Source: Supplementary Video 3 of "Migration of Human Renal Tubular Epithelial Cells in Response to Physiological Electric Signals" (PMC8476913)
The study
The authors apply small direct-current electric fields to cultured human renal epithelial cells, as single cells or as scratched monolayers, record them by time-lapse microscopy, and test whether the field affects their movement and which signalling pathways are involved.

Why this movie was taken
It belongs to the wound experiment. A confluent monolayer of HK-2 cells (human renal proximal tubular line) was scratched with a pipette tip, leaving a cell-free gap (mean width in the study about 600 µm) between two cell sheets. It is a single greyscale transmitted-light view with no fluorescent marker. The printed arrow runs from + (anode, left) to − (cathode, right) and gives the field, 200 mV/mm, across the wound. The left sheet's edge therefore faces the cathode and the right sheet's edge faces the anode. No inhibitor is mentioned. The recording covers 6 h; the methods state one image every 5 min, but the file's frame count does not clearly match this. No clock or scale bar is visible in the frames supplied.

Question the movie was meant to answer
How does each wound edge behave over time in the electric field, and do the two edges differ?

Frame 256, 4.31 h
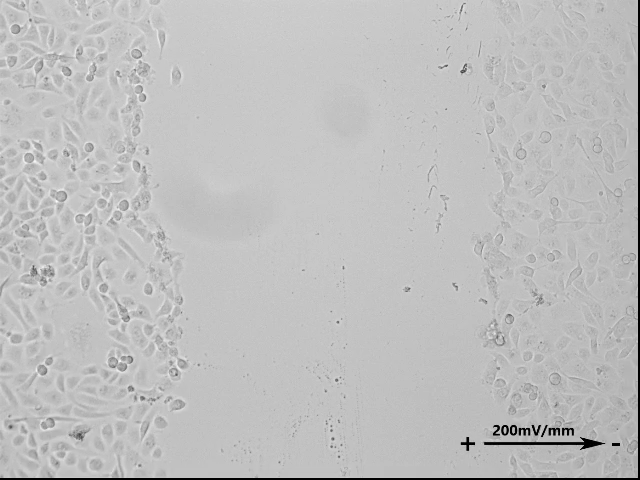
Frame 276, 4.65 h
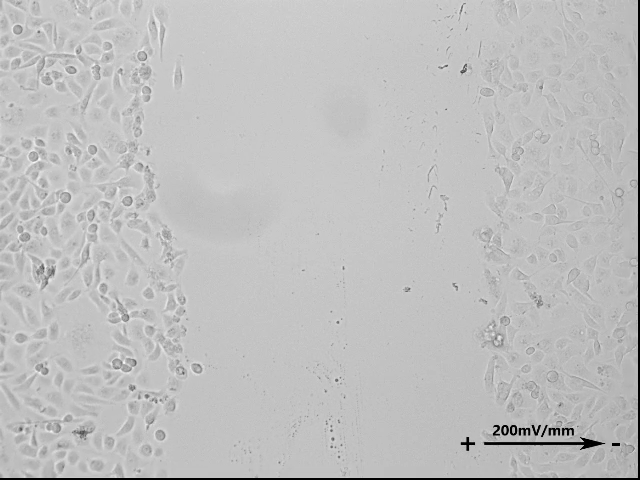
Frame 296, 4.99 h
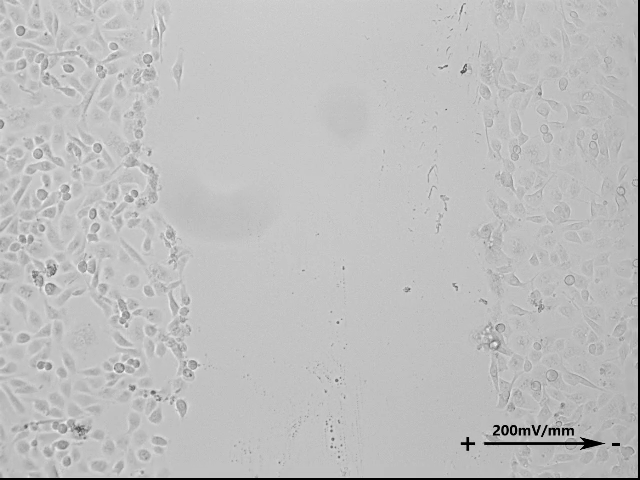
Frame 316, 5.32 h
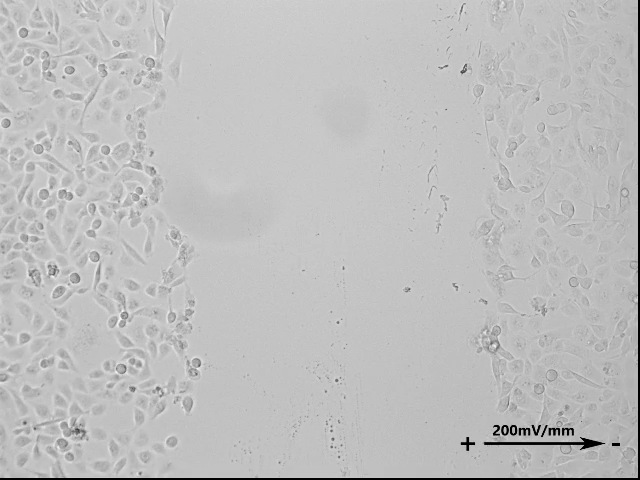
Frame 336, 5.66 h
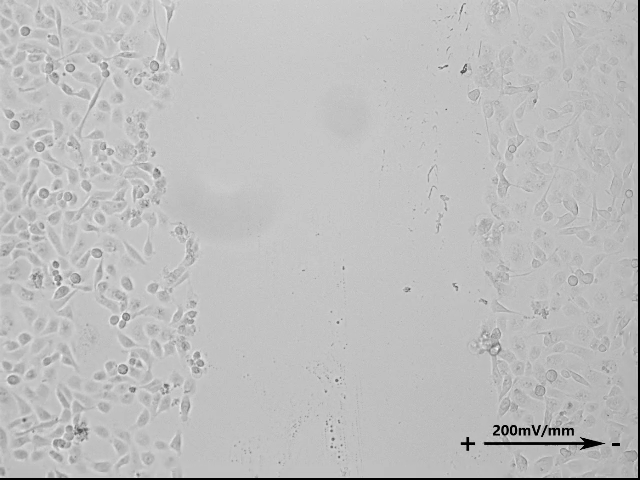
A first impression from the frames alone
The difference between the edges appears late: the cathode-side margin stalls while the anode-side margin continues. Frames and earlier notes: both margins creep inward from about 1.4 h. After about 4.3 h the anode-side edge gains roughly another 4% of the gap, while the cathode-side edge gains almost nothing and does not retreat. A field present from the start might be expected to separate the edges at once. Inference: a strong free-edge cue first masks a cathodal bias, or the field response builds over hours as junctions, adhesions or transport change. Unequal damage or density between the sheets could also produce it.

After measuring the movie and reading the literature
Wound edges separate late in electric field
In the one filmed wound, both kidney-cell edges first crept into the gap about equally, and only after about four hours in the field did the edge facing the negative pole clearly pull ahead; whether the field caused this timing could not be tested.

The causal tests could not be run: there is one wound, no field-free time course, no reversal and no delayed field. What follows describes that wound.

Two sheets of human kidney cells face each other across a scratch in a steady field. The first reader said the edges differ only late, and the pixels agree. With stage drift removed, neither edge moves appreciably for about 1.4 h. Both then advance at similar rates, have equal displacements at 2-3 h, and differ clearly only from 4.5 h. After 4.3 h the left edge gains another 4% of the gap and the right about 1%. On the left, 15 of 15 row blocks keep advancing. On the right, 6 of 9 slow, 3 speed up and 4 retreat slightly, so the mean slowdown is not significant from the outline alone.

Patches inside the sheets say more. Near the margins, the mean of the two sheets' velocities along the field is indistinguishable from zero until 4 h, then 2-3 px/h towards the cathode. In the interiors the mean is above zero from 2 h, carried by the left sheet. The right interior, apart from a brief cathodal drift at 0.5-1 h, shows none until 4.5 h, then moves towards the cathode, away from the wound. Debris, an added artificial shift and a restriction to flat patches argue against drift, focus loss and loose cells.

A constant bias simply added to a free-edge cue would have shown early at the margins, if both sheets are driven inward equally, which is untested. A response building gradually fits better but is an inference. Speed climbs several-fold in both sheets, so recovering motility may suffice; loosening of the sheet was looked for and not seen. Isolated cells in the other two movies drift to the cathode on average from the first hour, but few cells carry that mean, so the contrast is only suggestive. Field-free wounds end with equal edges at 6 h, which favours the field over a habitual side difference but cannot date its effect. The authors report a stable field.

The paper shows this wound at 0 and 6 h and reports the final asymmetry; I found no time course. Competition between outgrowth and field, and slower alignment of cohesive sheets, are known, with delays of tens of minutes to an hour. What remains new is an unusually slow case, in one recording.

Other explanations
1. A constant cathodal bias masked by the free edge (15%). If cues simply add and both sheets are equally inward-driven (untested), the margin mean should be cathodal from the start; it is zero to 4 h. The gradual interior rise from 2 h and a non-additive override keep this alive.
2. Late field onset or rising effective field (10%). The authors state field strength was measured at the beginning, during and at the end without fluctuation; switch-on relative to frame 1 cannot be seen.
3. Sheet-specific damage, density, debris, optics, or a tissue flow unrelated to the field (20%). Right texture falls from 9.8 to 4.2, debris lies near that margin, and rows disagree (3 of 9 speed up). Against: debris-free rows, shift test, late reversal of the right interior. Not excluded without a no-field time course.
4. Measurement noise or drift (5%). Disfavoured by debris control and intervals; the exact break time is not established.

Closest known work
Nearest: PMC8307614 (passages read): mouse skin monolayers; strongly cohesive sheets took 35 min longer to align to a field, and leading edges collapsed. Same: collectivity delays the response. Left as new: a delay of hours, in HK-2, seen at two opposed scratch edges of one wound.
PMC8962779 (passages read): MDCK; leading and trailing edges both follow the field while competing with outward growth. Differs: one directionality measure peaks about 1 h after onset.
PMC10925272 (passages read): cue-competition model, edges less field-sensitive than bulk. Same: separate outgrowth and field terms.
PMC11186957 (passages read): MDCK excitation 0.26 h, adaptation about 2 h: fast peak then decline, unlike the ramp here.
PMC7753989 (passages read): HaCaT sheets, 6 h, anodal; no late edge split seen in those passages.
PMC10013350 (passages read): keratinocyte wounds in fields; timing of edge splitting not seen in those passages.
PMC10365154: abstract opening only, not opened.

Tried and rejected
Lowest texture thresholds on the right edge jump to debris and were set aside. Debris as the cause was not supported on debris-free rows. Loose rounded cells as the source failed when only low-contrast patches were used. Progressive loosening or loss of neighbour coordination was not seen. A first single-cell tracker gave broken tracks and wide errors; mutual-nearest steps were used instead, but they miss fast steps and their intervals ignore cell-to-cell variation. A sharp break at 4.3 h was not established. The earlier wording that the shared drift is absent until 4 h was narrowed to the margins, because the interior mean is above zero from 2 h.

